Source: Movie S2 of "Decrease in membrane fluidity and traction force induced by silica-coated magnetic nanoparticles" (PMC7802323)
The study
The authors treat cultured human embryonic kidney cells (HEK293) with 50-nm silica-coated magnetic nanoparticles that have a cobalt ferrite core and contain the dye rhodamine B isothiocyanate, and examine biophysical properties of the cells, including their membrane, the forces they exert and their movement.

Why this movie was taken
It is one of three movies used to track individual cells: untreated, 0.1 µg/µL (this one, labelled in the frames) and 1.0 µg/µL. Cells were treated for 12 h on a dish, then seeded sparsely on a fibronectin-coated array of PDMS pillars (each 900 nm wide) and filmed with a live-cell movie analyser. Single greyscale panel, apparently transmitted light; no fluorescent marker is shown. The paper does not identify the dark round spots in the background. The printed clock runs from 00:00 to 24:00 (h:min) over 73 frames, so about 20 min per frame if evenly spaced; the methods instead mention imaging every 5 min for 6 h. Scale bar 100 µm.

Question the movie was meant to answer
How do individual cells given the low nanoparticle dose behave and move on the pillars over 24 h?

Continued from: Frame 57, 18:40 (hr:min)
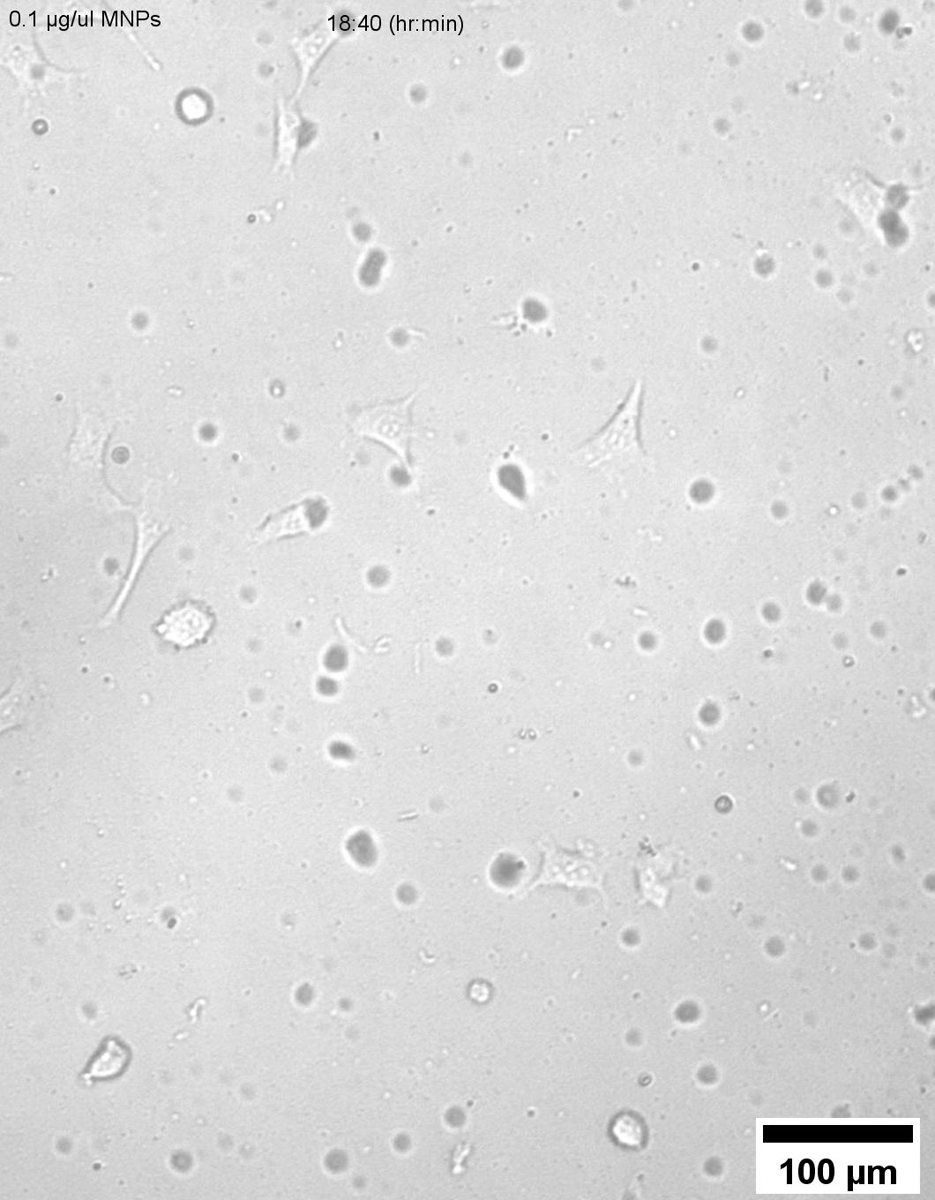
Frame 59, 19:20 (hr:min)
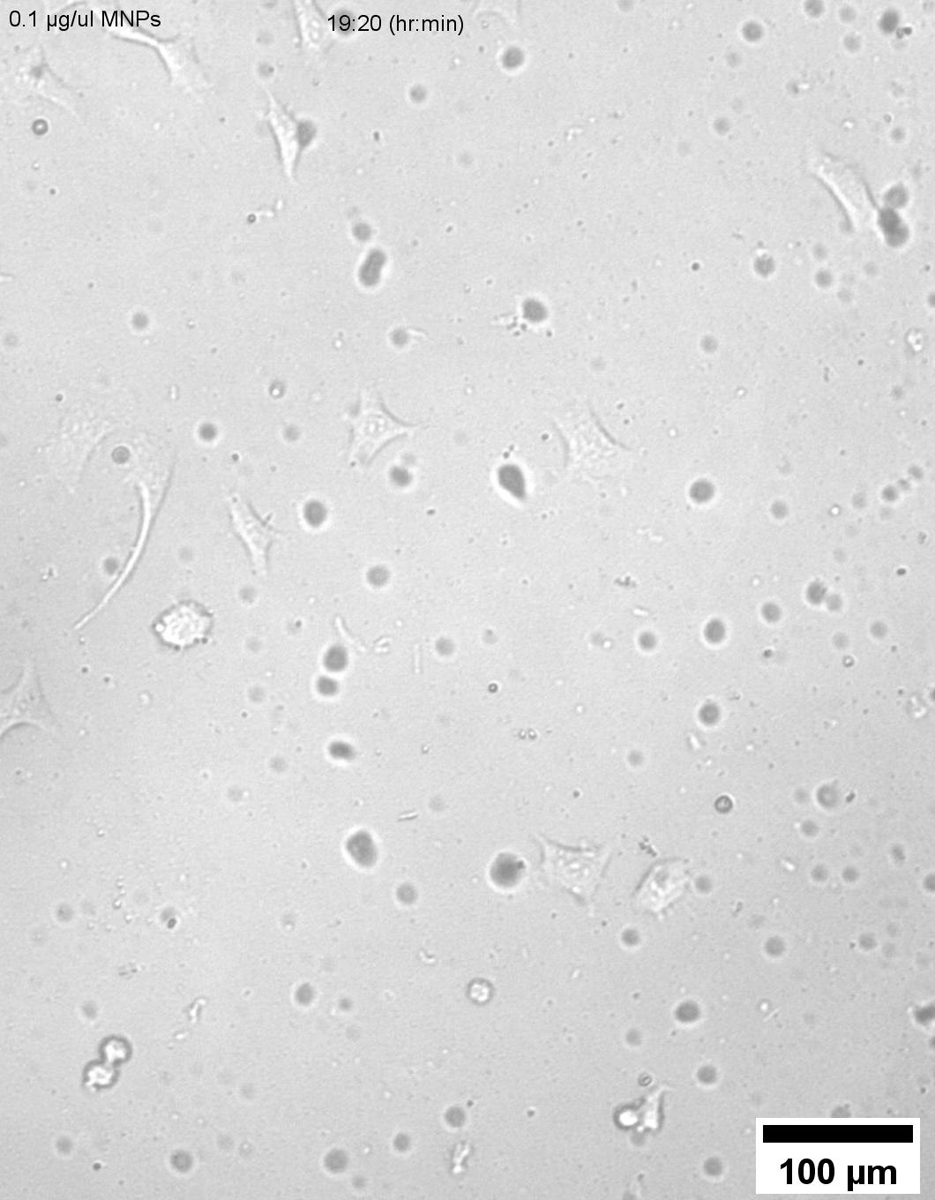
The lower-left cell has divided, confirming its rounding as mitotic. By 19:00 it draws in its tail and becomes a dark-rimmed sphere, and at 19:20 it is two blebbed lobes about 20 µm apart. The bottom cell completes its rounding too, but is now a bright ball joined to a jagged, pointed part. One daughter may be respreading first, or a single cell may be blebbing as it re-adheres.

The long-tailed cell's sphere is gone by 19:00; about 50 µm away, against the top edge, lies an elongated refractile body with a waist, and at 19:20 a flat cell with a thick, long tail. The waist could be a cleavage furrow, but no separate daughters are clear, so division there is unconfirmed; the cell may simply have respread or drifted off.

Both central daughters release their dark spots by 19:00 and repeatedly change axis, weakening the anchorage idea. One left daughter advances a broad front upward while its tail reaches about 110 µm, suggesting delayed rear release. The satellite-associated body stays spiky and unspread.

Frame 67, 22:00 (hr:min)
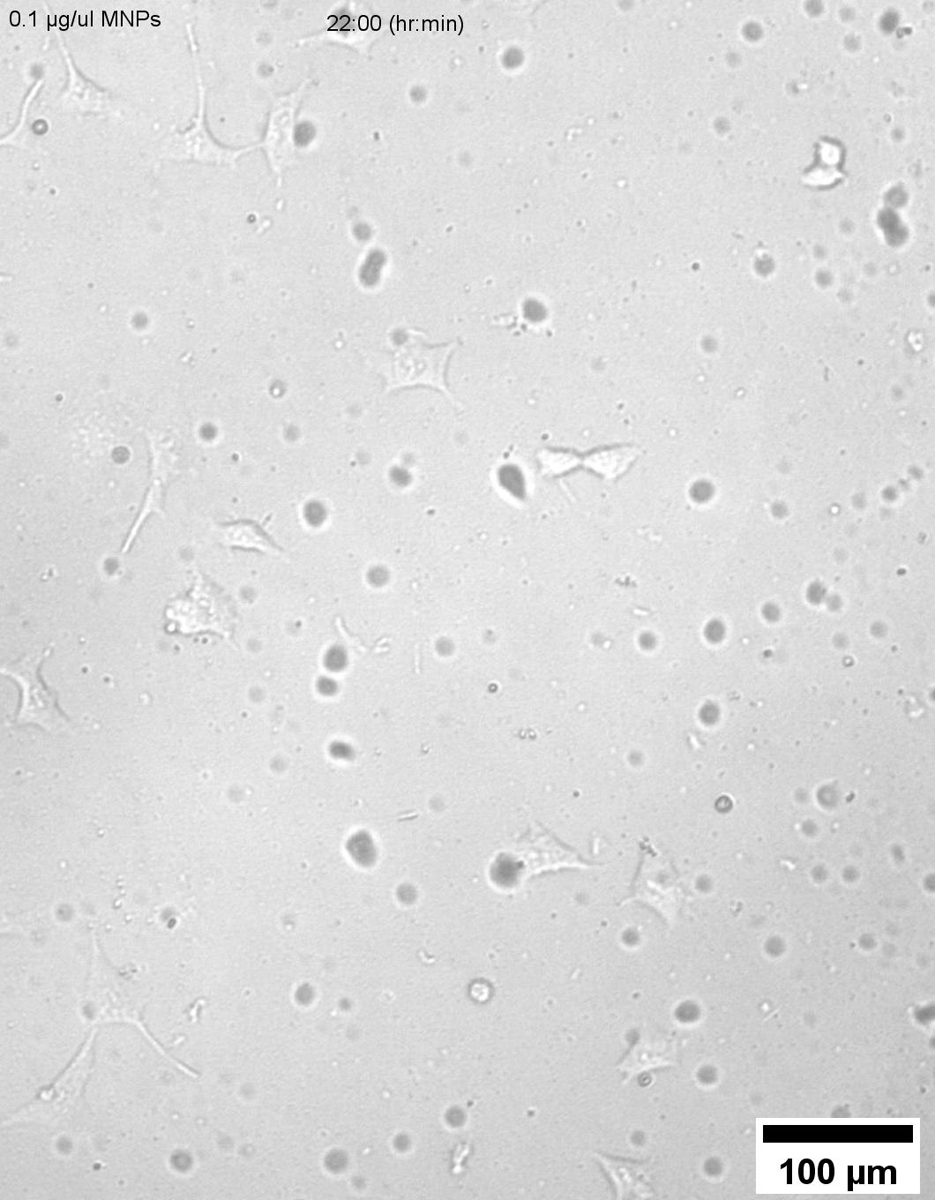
The two far-right sisters now divide again, nearly in step. The nearer one is spread at 20:20, a sphere by 20:40 with dark bar-like structure inside, probably aligned chromosomes, then two lobes at 21:40, split roughly perpendicular to the bars. By 22:00 its daughters are flattening apart, joined by a narrow neck. Its sister, some 250 µm away, thickens at 21:00, rounds by 21:20 and is two-lobed at 22:00. If I have tracked them correctly, both were born near 01:20, implying a cycle of about 20 h, so this dose does not prevent a second division here.

The bottom cell did divide: two cells linked by a neck at 19:40–20:00 part by 20:20 and now lie about 80 µm apart. The lower-left daughters regrip within 20 min, extending long processes.

The satellite-associated body finally spreads from 20:40, gaining thin, pointed margins. My lean toward injury was therefore too strong; severe delay, perhaps after failed cytokinesis, now fits better.

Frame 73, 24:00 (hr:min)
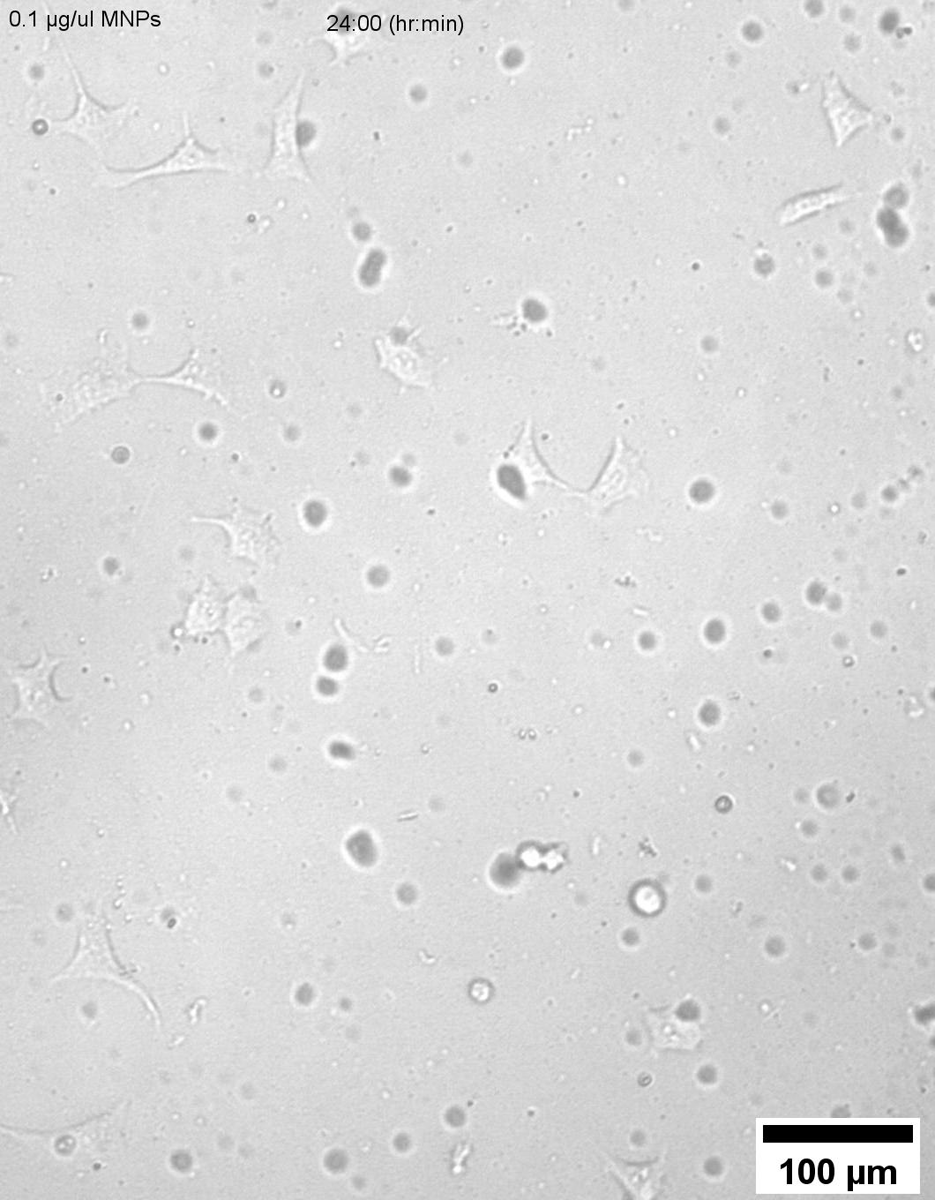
A second round of mitosis reaches the lower-right pair. The cell beside the large dark spot stays spread until 22:40, gathers by 23:00 and is a sphere at 23:20. A dark bar crosses it at 23:40, and by 24:00 it is two blebbed lobes, split roughly across the bar. Its neighbour is spread at 23:20 but round from 23:40, probably mitotic, though the movie ends before it cleaves. If these are the sisters from 06:40, their cycle is about 17 h.

The newest far-right daughters flatten; one pair separates by 23:20, while the other spreads into two concave-sided cells, touching through fine processes at 24:00. One left cell loses its long tail between 23:00 and 23:20 and ends about 70 µm up, again suggesting delayed rear release.

The satellite-associated body now shows two flattened parts with a boundary, favouring slow-respreading daughters over the failed cytokinesis I last preferred. Low-dose cells thus attach, migrate and divide repeatedly; whether more slowly requires the untreated movie.

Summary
HEK293 cells grip fibronectin through integrins, generally pushing edges out with actin and pulling with myosin II; here only shape and position report this machinery. Rounded cells settled from 00:00 and many spread within 01:20, though a few stayed round. Cells then remodelled repeatedly: between about 02:20 and 12:00 some advanced a broad front while long tails or concave rears lagged, whereas others reshaped in place.

Division interrupted this cycle again and again. Cells rounded, cleaved, usually re-gripped within about 20–60 min, and separated. Divisions occurred at 01:20 (two), 06:40–07:00 (probably three), 12:40–13:40 (two), 16:40 (one), about 19:20 (two), 21:40–22:00 (two) and 24:00 (one). About a dozen cells or fresh daughters at 01:20 became roughly 20 at 24:00, although cells also crossed the borders. One low refractile cell rounded, shrank by 10:40 and never recovered, probably dying. The fixed dark spots behaved as features of the substrate or optics.

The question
Low-dose cells attach, spread, migrate intermittently and divide. Migration varied: the upper-left cell moved about 55 µm from 09:20 to 12:00, the top cell about 40 µm from 02:20 to 05:20, while the central cell mainly reshaped. Direction often reversed, and mitosis or neighbour contact interrupted travel. Spreading shows at 00:20–01:40, migration at 05:20, 12:00 and 17:00, and division at 01:20, 06:40, 13:40, 16:40 and 22:00–24:00. The untreated movie shows the same repertoire; there too some cells stay round for 6–9 h, and one divides from that state near 09:40, so prolonged roundness alone is not a particle effect. Its last frame repeats one from about 11:40 and should not be used as an endpoint. In other work from this group, 0.1 µg/µL reduced HEK293 spreading and rigidity sensing (PMC7672867). Whether speed or persistence falls here needs every cell tracked across doses; unresolved pillars hide force, and some identities are uncertain because cells cross and leave the field.

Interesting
First, recovery after division varied enormously. Most daughters flattened within an hour, the far-right pair took over four hours, and the satellite-associated pair about 14 h. Both slow pairs came from mothers never seen to spread, so a lasting attachment defect or late plating recovery may explain the delay better than division itself; uneven particle inheritance or incomplete cytokinesis are also possible. I am confident of the delay, less so of the satellite pair's history. Imaging rhodamine particle load, DNA and membrane through division would test it.

Second, the far-right sisters apparently divided again nearly together after about 20 h, despite lying some 250 µm apart; the lower-right sisters both rounded around 23:20–23:40, about 17 h after birth. Inherited cell-cycle timing could account for this; sister cycle times correlate strongly in untreated HCT116 cells (r about 0.73, PMC6299096). Confidence is moderate, given two pairs, one sister not seen to cleave, and 20-min sampling. Automated lineages with a FUCCI reporter, across doses, would test it.

Third, small rod-like or branched fragments arrive during filming and then stay put. A curved rod and a straight one appear between 09:20 and 09:40 beside the paired dark spots, where no cell was present, and keep their shape to 24:00. They therefore probably settled from the medium as debris or microbes rather than being shed there by a retracting tail; their lack of visible growth favours debris. Confidence in their nature is low; a membrane dye plus DNA staining would discriminate.

